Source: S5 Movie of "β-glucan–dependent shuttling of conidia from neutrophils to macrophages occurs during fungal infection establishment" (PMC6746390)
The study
The authors film neutrophils and macrophages in living zebrafish embryos during the first hours after fungal spores or other particles are injected into the tail muscle, and test how particle size and surface chemistry affect what these cells do with them.

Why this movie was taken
It covers particles that are not spores. Three clips run one after another: (A) zymosan, yeast cell-wall particles about 3 µm across, calcofluor-stained; (B) uncoated fluorescent plastic beads, about 2 µm; (C) similar beads coated with β-glucan (laminarin). Neutrophils are green (mpx:EGFP), macrophages red (mpeg1-driven mCherry), particles blue. Embryos are about 2-3 days old. Images are confocal z-stacks, typically one every 33 s or so. The printed clock is in minutes (1 min in the first frame, 212 min in the last) and probably restarts with each clip. Scale bar 10 µm; its drawn length differs between clips. Pauses and white arrows mark moments chosen by the authors.

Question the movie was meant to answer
How do neutrophils and macrophages handle each kind of particle, and how do the two cell types interact with each other, over time?

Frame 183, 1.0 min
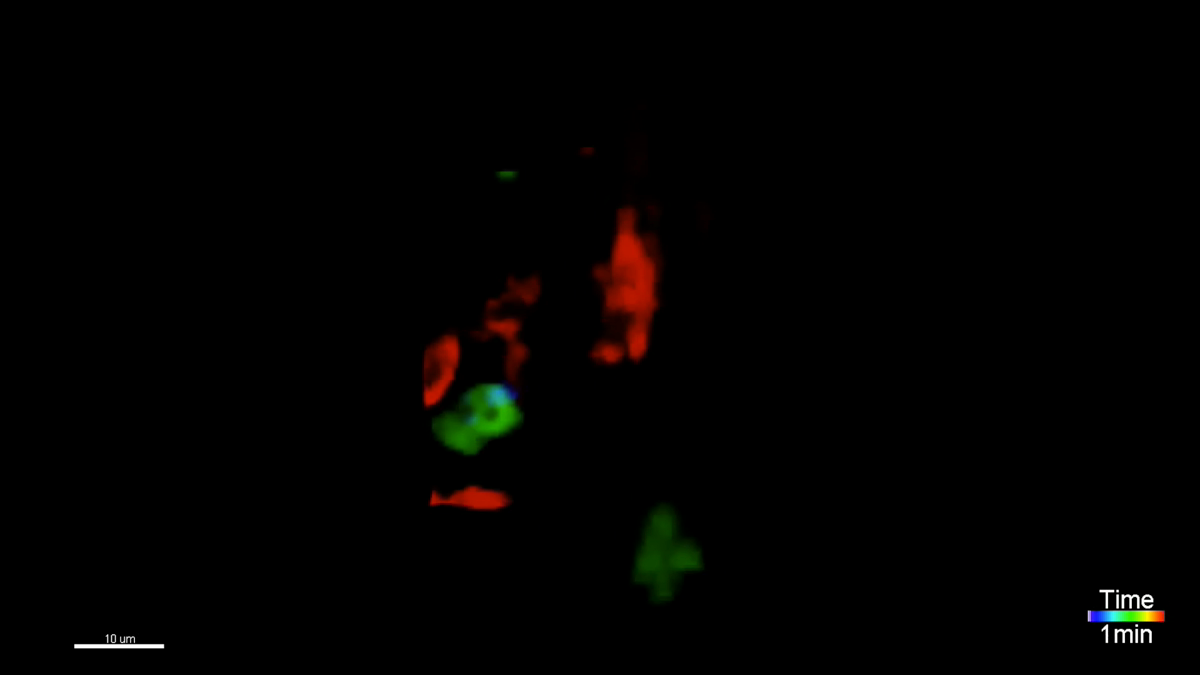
Two phagocytes share the job of clearing particles from the embryo's tail muscle: neutrophils (mpx:EGFP), which are fast, short-lived and amoeboid, and macrophages (mpeg1-driven mCherry), which are usually slower, with long, branched processes. Both crawl on actin-driven protrusions, and in other work both recognise yeast-wall β-glucan through surface receptors, then wrap the particle in membrane and seal it into a phagosome. At this age adaptive immunity is not yet working, so these innate cells act largely alone. Zymosan offers fungal wall chemistry without a living fungus; comparing it with bare and β-glucan-coated beads tests whether surface chemistry governs uptake and any dealings between the two cell types.

As the clip opens, one neutrophil already appears to carry zymosan. Calcofluor signal of about 3 µm overlaps its EGFP at one edge, with a weaker patch deeper in the cell, although part of the larger signal reaches past the EGFP, so engulfment may be incomplete. The dark hole in its cytoplasm could be a phagosome or part of the nucleus. A thin macrophage process ends beside that particle, close enough for possible contact, and other macrophage profiles flank the cell. A second neutrophil, farther off, shows no cargo.

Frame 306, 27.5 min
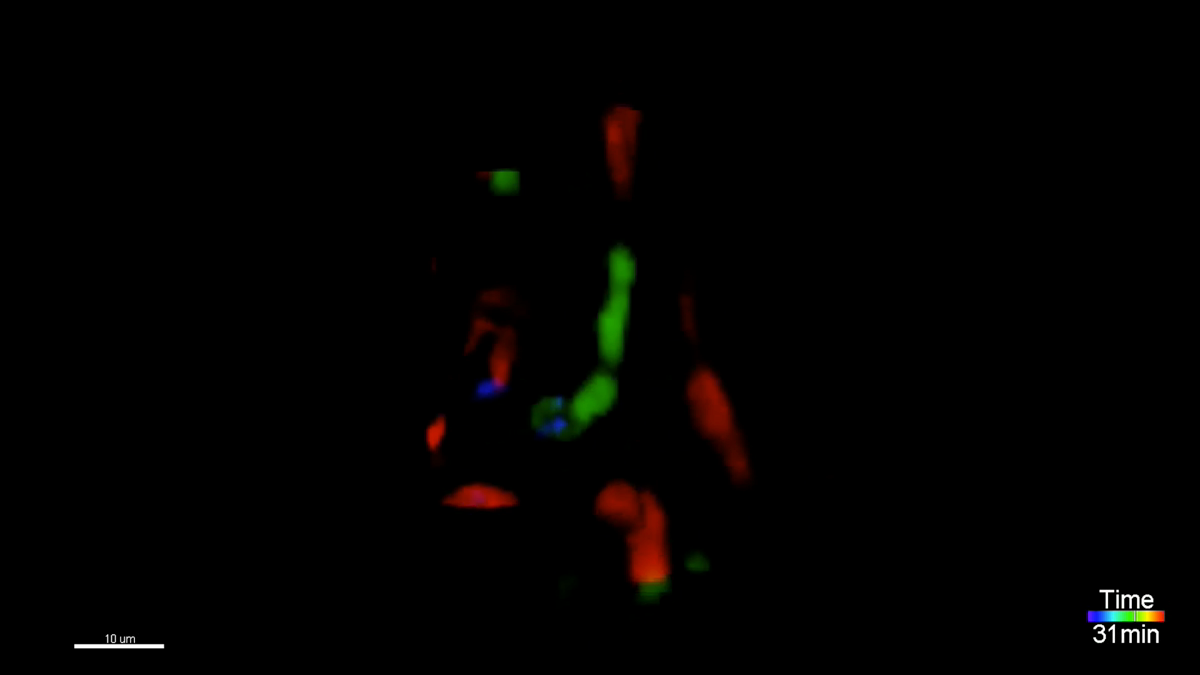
The carrier neutrophil parts from one zymosan particle and leaves with others, while the particle it leaves ends up against a macrophage process. By 5 min on the clock, calcofluor at the neutrophil's edge overlaps mCherry from the thin process, so all three meet there. The neutrophil stays almost in place for about 20 min, pushing a lobe away from that contact. It pulls clear by about 28 min, and by 31 min its rounded, dimmer rear holds at least two calcofluor spots. This fits a neutrophil-to-macrophage handover, although the particle may only have been gripped at the surface, as its incomplete overlap at 1 min allowed. Uptake by the macrophage is not yet clear.

Its leading end also lies against a second macrophage for most of the time from 19 to 28 min, with no visible cargo exchange, so even prolonged contact does not by itself pass cargo on. The neutrophil then turns: at 30 min its front sprouts a new prong, and by 31 min a long EGFP strand runs ahead of it, probably its own pseudopod. Other neutrophils pass through, probably attracted by injury or particle signals.

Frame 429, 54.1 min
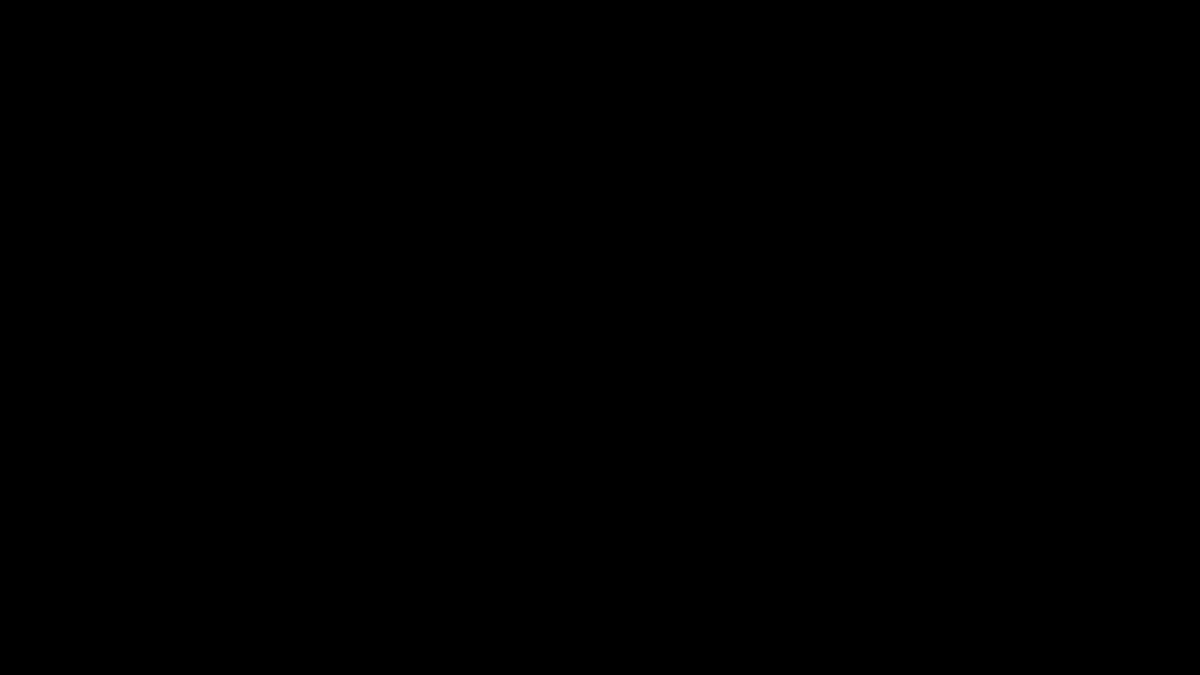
The carrier neutrophil gives its zymosan to a macrophage and moves on intact, the clearest cell-to-cell transfer so far. Between 31 and 37 min its long strand shortens into one compact body and extends again, so this is one stretched cell with its cargo at the rear. Meanwhile the macrophage behind it extends toward that rear. At 40 min, where the authors' arrow points, calcofluor bulges past the EGFP edge, and then EGFP almost withdraws from around it. By about 41 min the calcofluor lies just beyond the neutrophil's tip and touches a thin macrophage process; by 42 min it sits inside a rounded mCherry tip. It stays there as that process pulls back, and no EGFP cell shows cargo.

The neutrophil probably exposed or expelled its particles at the rear, and the macrophage bound and engulfed them within about a minute, perhaps through β-glucan receptors. Eating a dying neutrophil fits poorly: almost no EGFP enters the macrophage with the cargo, and the donor keeps changing shape. Whether the cargo was free for a moment or still held by a strand too thin to see stays open.

The particle dropped earlier overlaps mCherry only on and off, so that one is a release without proven uptake. The blank frame only separates clips.

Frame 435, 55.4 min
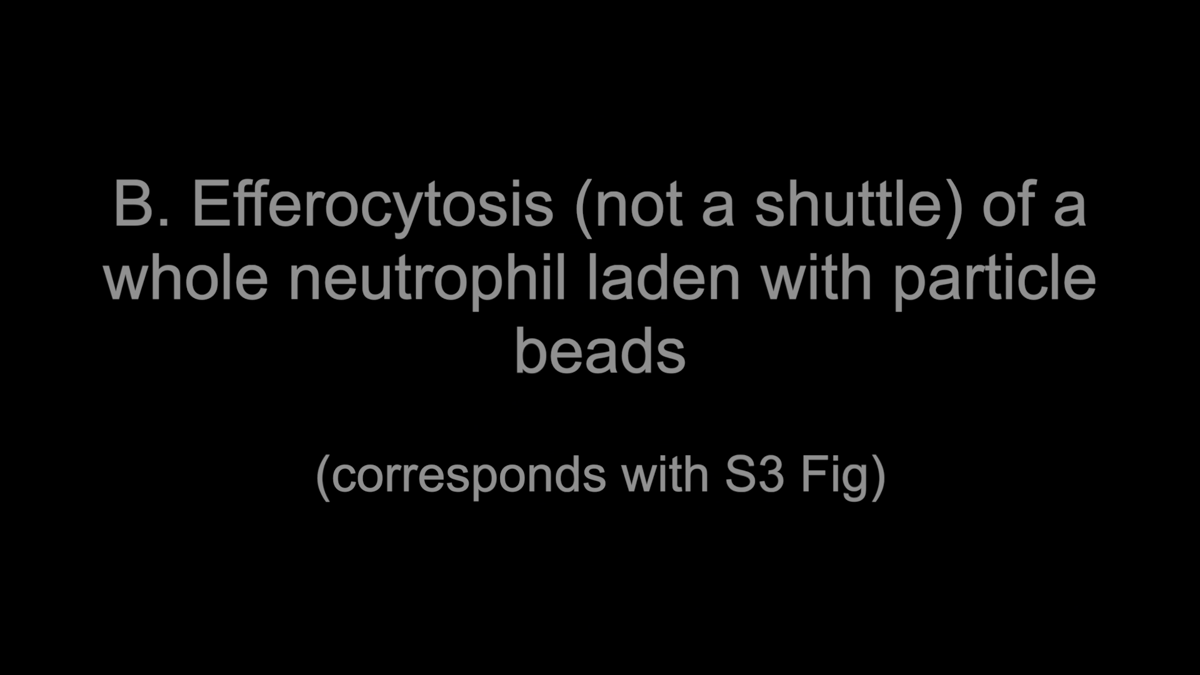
No cells are in view here. The title card opens the uncoated-bead clip and gives the authors' reading of it: a macrophage takes up a whole bead-laden neutrophil (efferocytosis), rather than receiving its cargo by "shuttle", their term for a handover like the zymosan transfer. That is their claim, and nothing in this frame tests it yet.

The two routes should leave different traces. In a shuttle, only the particle changes cells, and the neutrophil crawls off with its EGFP. In efferocytosis, EGFP and beads should enter the macrophage together and no neutrophil should leave. In other systems, dying neutrophils stop migrating, round up and expose phosphatidylserine, which macrophages recognise. Their EGFP then fades in the acidic, degradative phagosome, while plastic beads persist.

Bare beads lack β-glucan, so the macrophage would probably be responding to the dying cell rather than to its cargo. One example cannot show that surface chemistry decides the route.

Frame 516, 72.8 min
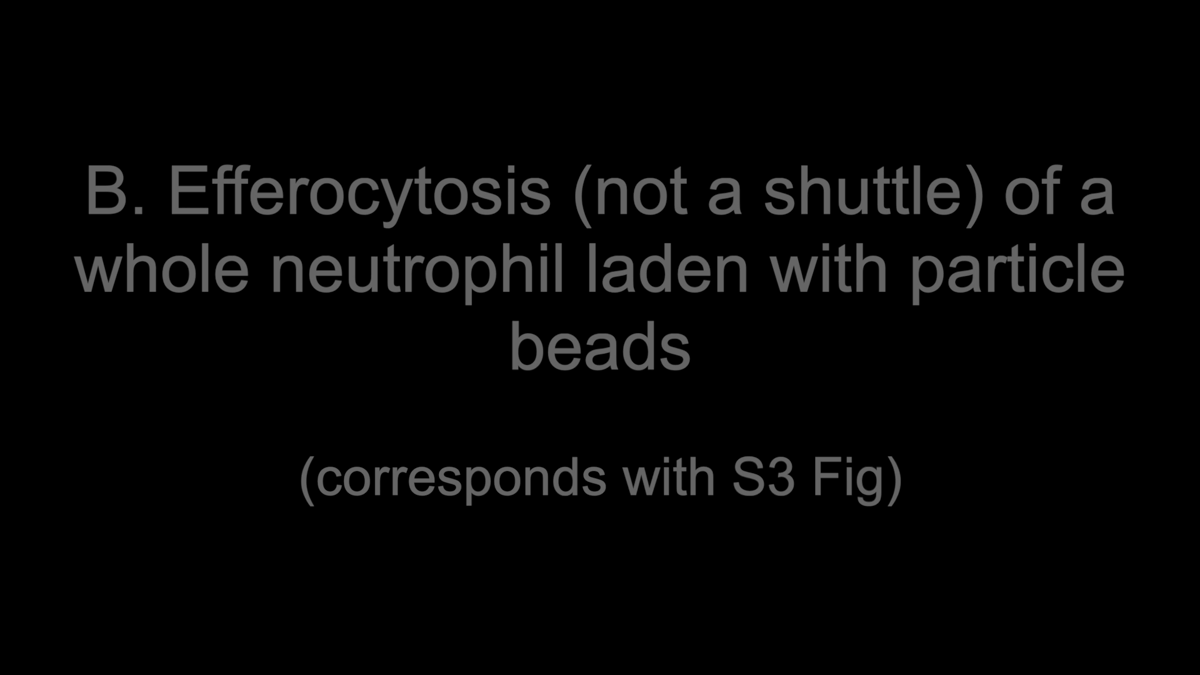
No cells or beads appear in this interval; the same title card stays up and begins to fade, so the neutrophils and macrophages give no new evidence, and the authors' claim of efferocytosis remains untested. The minutes assigned to the card are not time in the embryo, so no biological process should be timed across this gap.

The zymosan handover remains the only transfer seen so far. When the bead clip starts, the order of events in the neutrophil will matter most. If it stops crawling and rounds up before a macrophage engulfs it, it was probably already dying. If it is still crawling when a macrophage seizes it, capture of a live cell becomes possible. Overlap of EGFP and mCherry alone would not settle uptake, because two cells stacked in depth can look the same; the EGFP and beads should stay enclosed and move with the macrophage.

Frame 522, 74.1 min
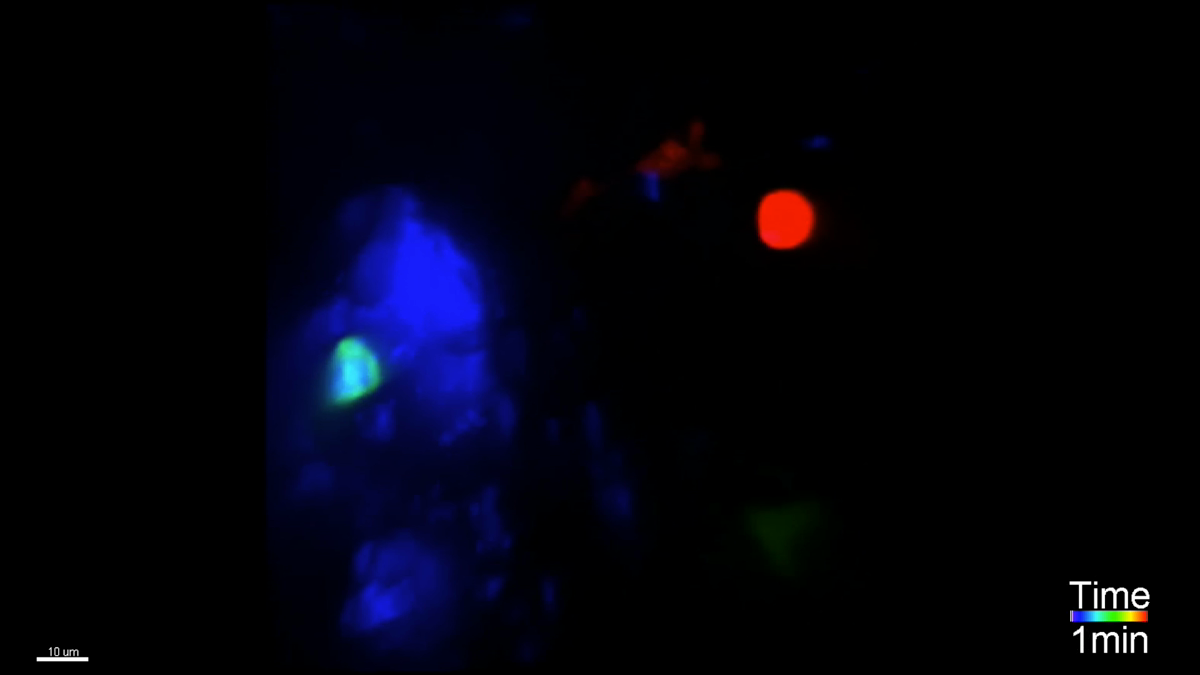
In this second embryo, a neutrophil has apparently already loaded itself with uncoated beads before any macrophage reaches it. Its EGFP forms a rim around a strong central bead signal, brighter than the material just outside the cell, which suggests packed phagosomes more than beads lying above or below it. Bare plastic evidently does not prevent uptake, perhaps because host proteins coat it or the neutrophil senses it through scavenger receptors. The cell sits beside a bead deposit tens of micrometres long, far more than one phagocyte could clear.

The neutrophil is compact, about 10 by 13 µm, with no clear leading protrusion. It could be pausing to feed, slowed by its load, or starting to die; one time point cannot say.

The macrophages are still some 50 µm or more away: a dim, branched one beside a few stray beads, and a bright, strikingly round one. Neither touches the carrier, so efferocytosis has not begun. A faint second neutrophil shows no cargo.

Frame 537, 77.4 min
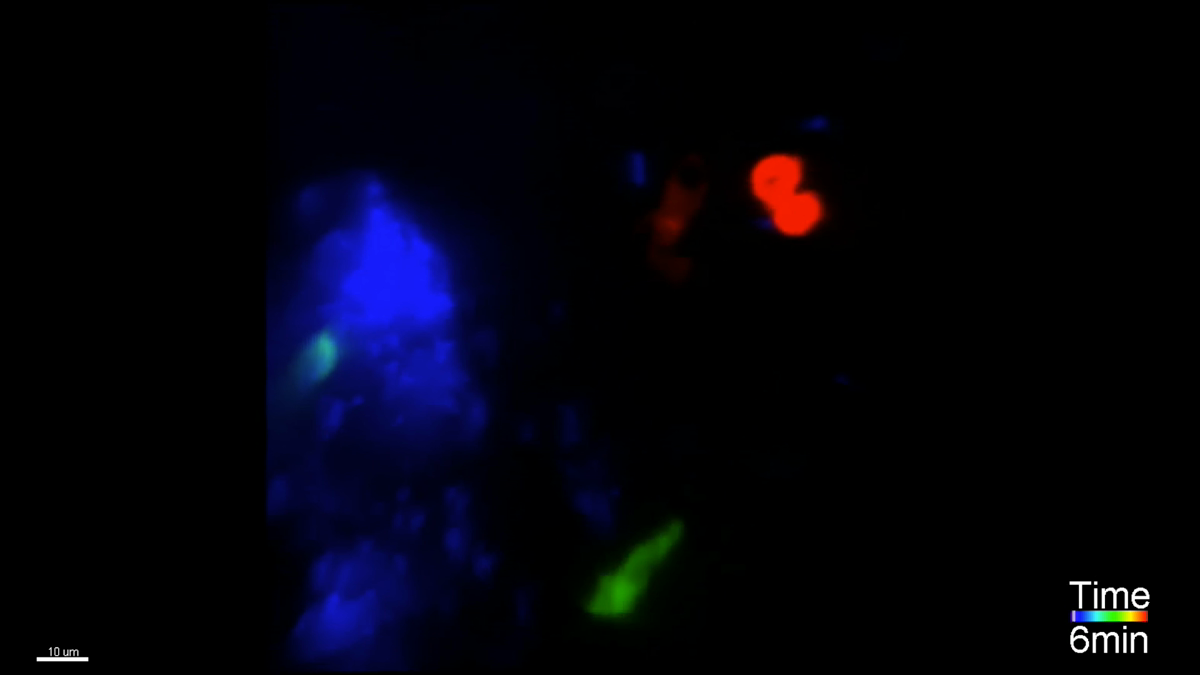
The round macrophage is probably dividing, so its roundness at 1 min now looks like mitotic rounding. By 3 min on the clock its mCherry body pinches at the middle, and by 6 min it is two similar lobes about 9 µm across, close to what halving an 11 µm sphere would give. An actomyosin ring typically closes a furrow this fast. Apoptotic blebbing or two overlapping cells is less likely, though no chromosome marker confirms mitosis and the lobes still touch.

The dim macrophage reshapes and extends past a stray bead without taking it up. The cargo-free neutrophil changes shape for about 4 min, then polarises and covers roughly 30 µm toward the bead deposit in 2 min.

The loaded neutrophil shows no clear crawling of its own; its small shift matches that of the deposit. Its narrowing and EGFP dimming could mean it is leaving the imaged volume as easily as dying. No macrophage has reached it, so efferocytosis has not begun.

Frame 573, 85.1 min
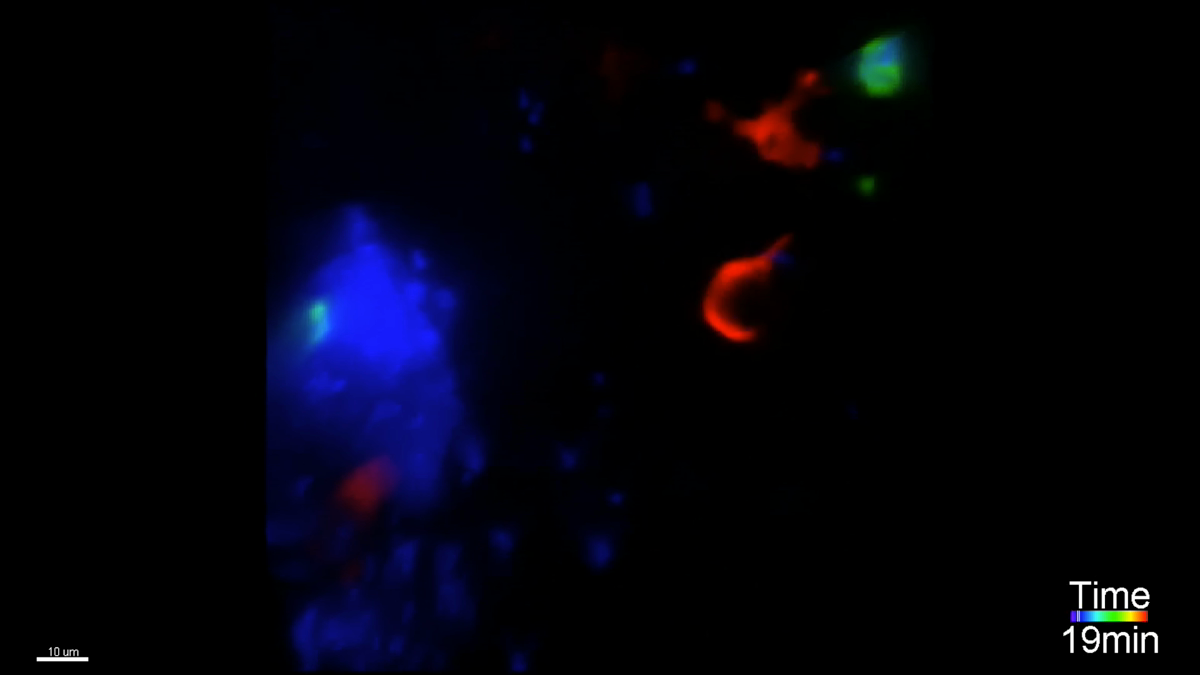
The round macrophage did divide: both halves start ruffling by 9 to 11 min on the clock, flatten and branch, and separate by about 15 min. Continued motility rules out apoptotic blebbing and fits daughters rebuilding actin protrusions after cytokinesis. One then crawls roughly 15 µm and curves into a crescent. Stray beads touching the daughters only shift with the tissue, so contact has not become uptake.

The dim macrophage travels about 80 µm to the bead deposit, probably following injury or particle cues, and ends some 35 µm from the first loaded neutrophil. That neutrophil's EGFP persists and flickers, favouring changing depth over death. The cargo-free neutrophil turns away from the deposit and leaves view.

A new neutrophil appears at 17 min where a bead already lay; by 19 min it is compact, with bead signal across much of its body, perhaps partly brought with it. The branched daughter's process ends about 9 µm away, making this pair a better candidate for efferocytosis, though they have not touched.

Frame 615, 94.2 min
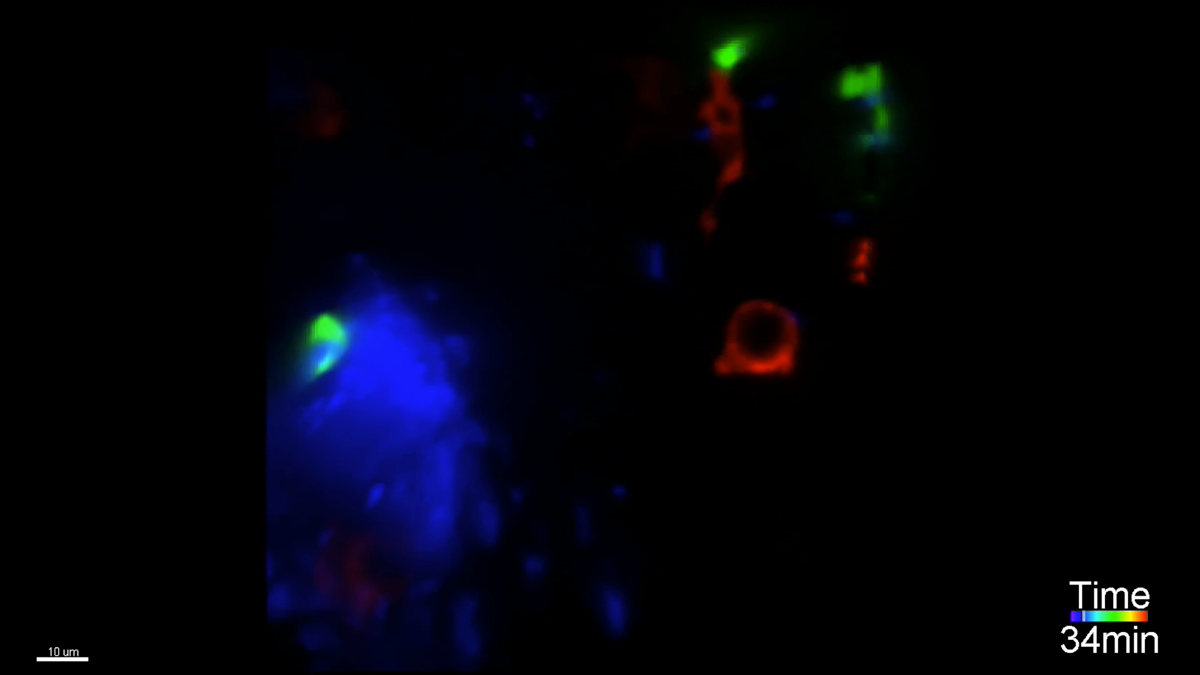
The branched macrophage makes its first sustained contact with a bead-loaded neutrophil, but does not eat it. Its process reaches the cell by 21 min on the clock and overlaps EGFP near the beads at 23 min. The neutrophil stretches past it, possibly alongside a second cell, then compacts; by 31 min a gap separates them and bead signal remains with EGFP. Such shape changes favour a living neutrophil, so contact alone evidently does not trigger efferocytosis, and no bead handover is clear. At 34 min its EGFP looks patchy, which could mean thinning, vacuoles or early breakup. The macrophage now extends to another neutrophil.

Its crescent-shaped sister closes by 23 min into a ring around a roughly 10 µm dark space that persists. This resembles a phagocytic cup sealing around something unlabelled, or a giant vacuole; it holds no visible EGFP or beads.

At the deposit, the first loaded neutrophil stays put but its EGFP brightens, further weakening the idea that it was dying.

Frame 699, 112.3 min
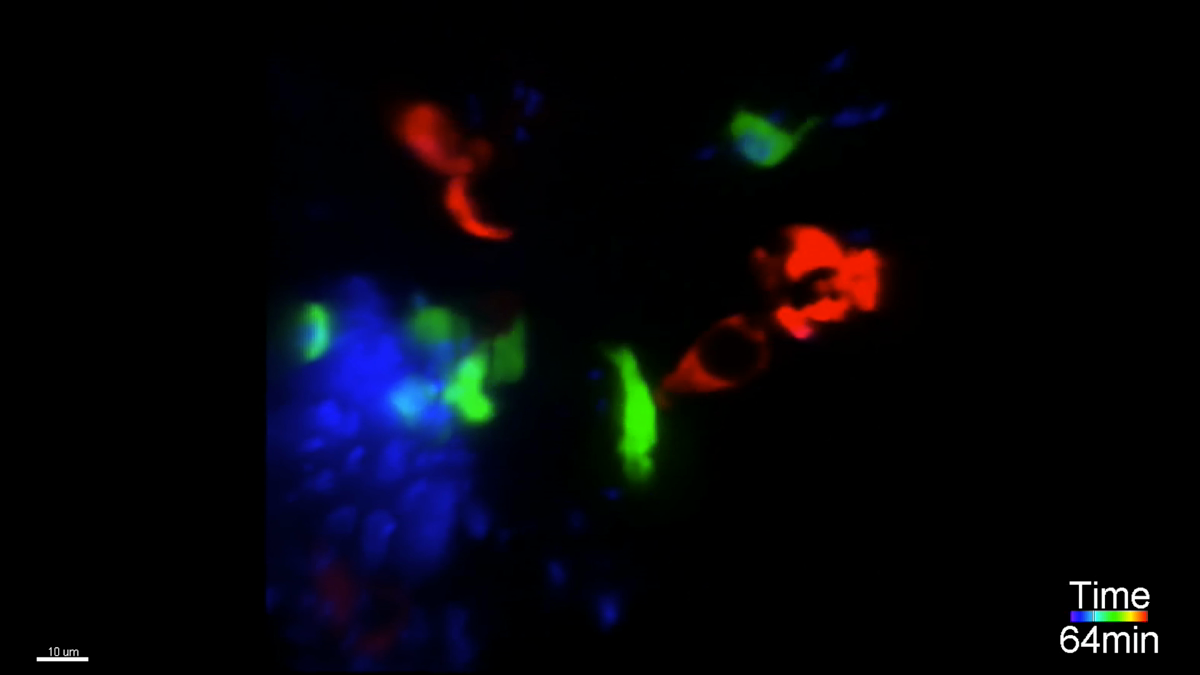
Neutrophils are now gathering and loading at the bead deposit: one carrier sits there at 34 min on the clock, a second joins by 48, a third by 53, and at least four are present by 64 min. The second is a bead-bearing neutrophil first seen between macrophage and deposit at 41 to 44 min; it extends lobes and crawls in with its beads, so a load need not stop migration and free beads can be carried back to the cluster. Bead signal overlaps several of the gathered cells. This resembles early clustering; in other work, neutrophils recruit one another with signals such as LTB4, but the deposit alone could attract them.

The upper carrier settles by 44 min, packed with beads and trailing a process toward stray ones. Its EGFP persists for 20 min, making the breakup I considered at 34 min unlikely if this is the same cell.

Brightly labelled neutrophils cross the ring-shaped macrophage at 41 min and from 49 to 53 min. EGFP briefly lies right over its dark space, which could look like uptake, but the space is dark again once each cell moves on. This is passing contact, above or below the macrophage, not engulfment. A large, ruffled macrophage arrives by 59 min, with bead signal at its edge suggesting binding. No efferocytosis is evident yet.

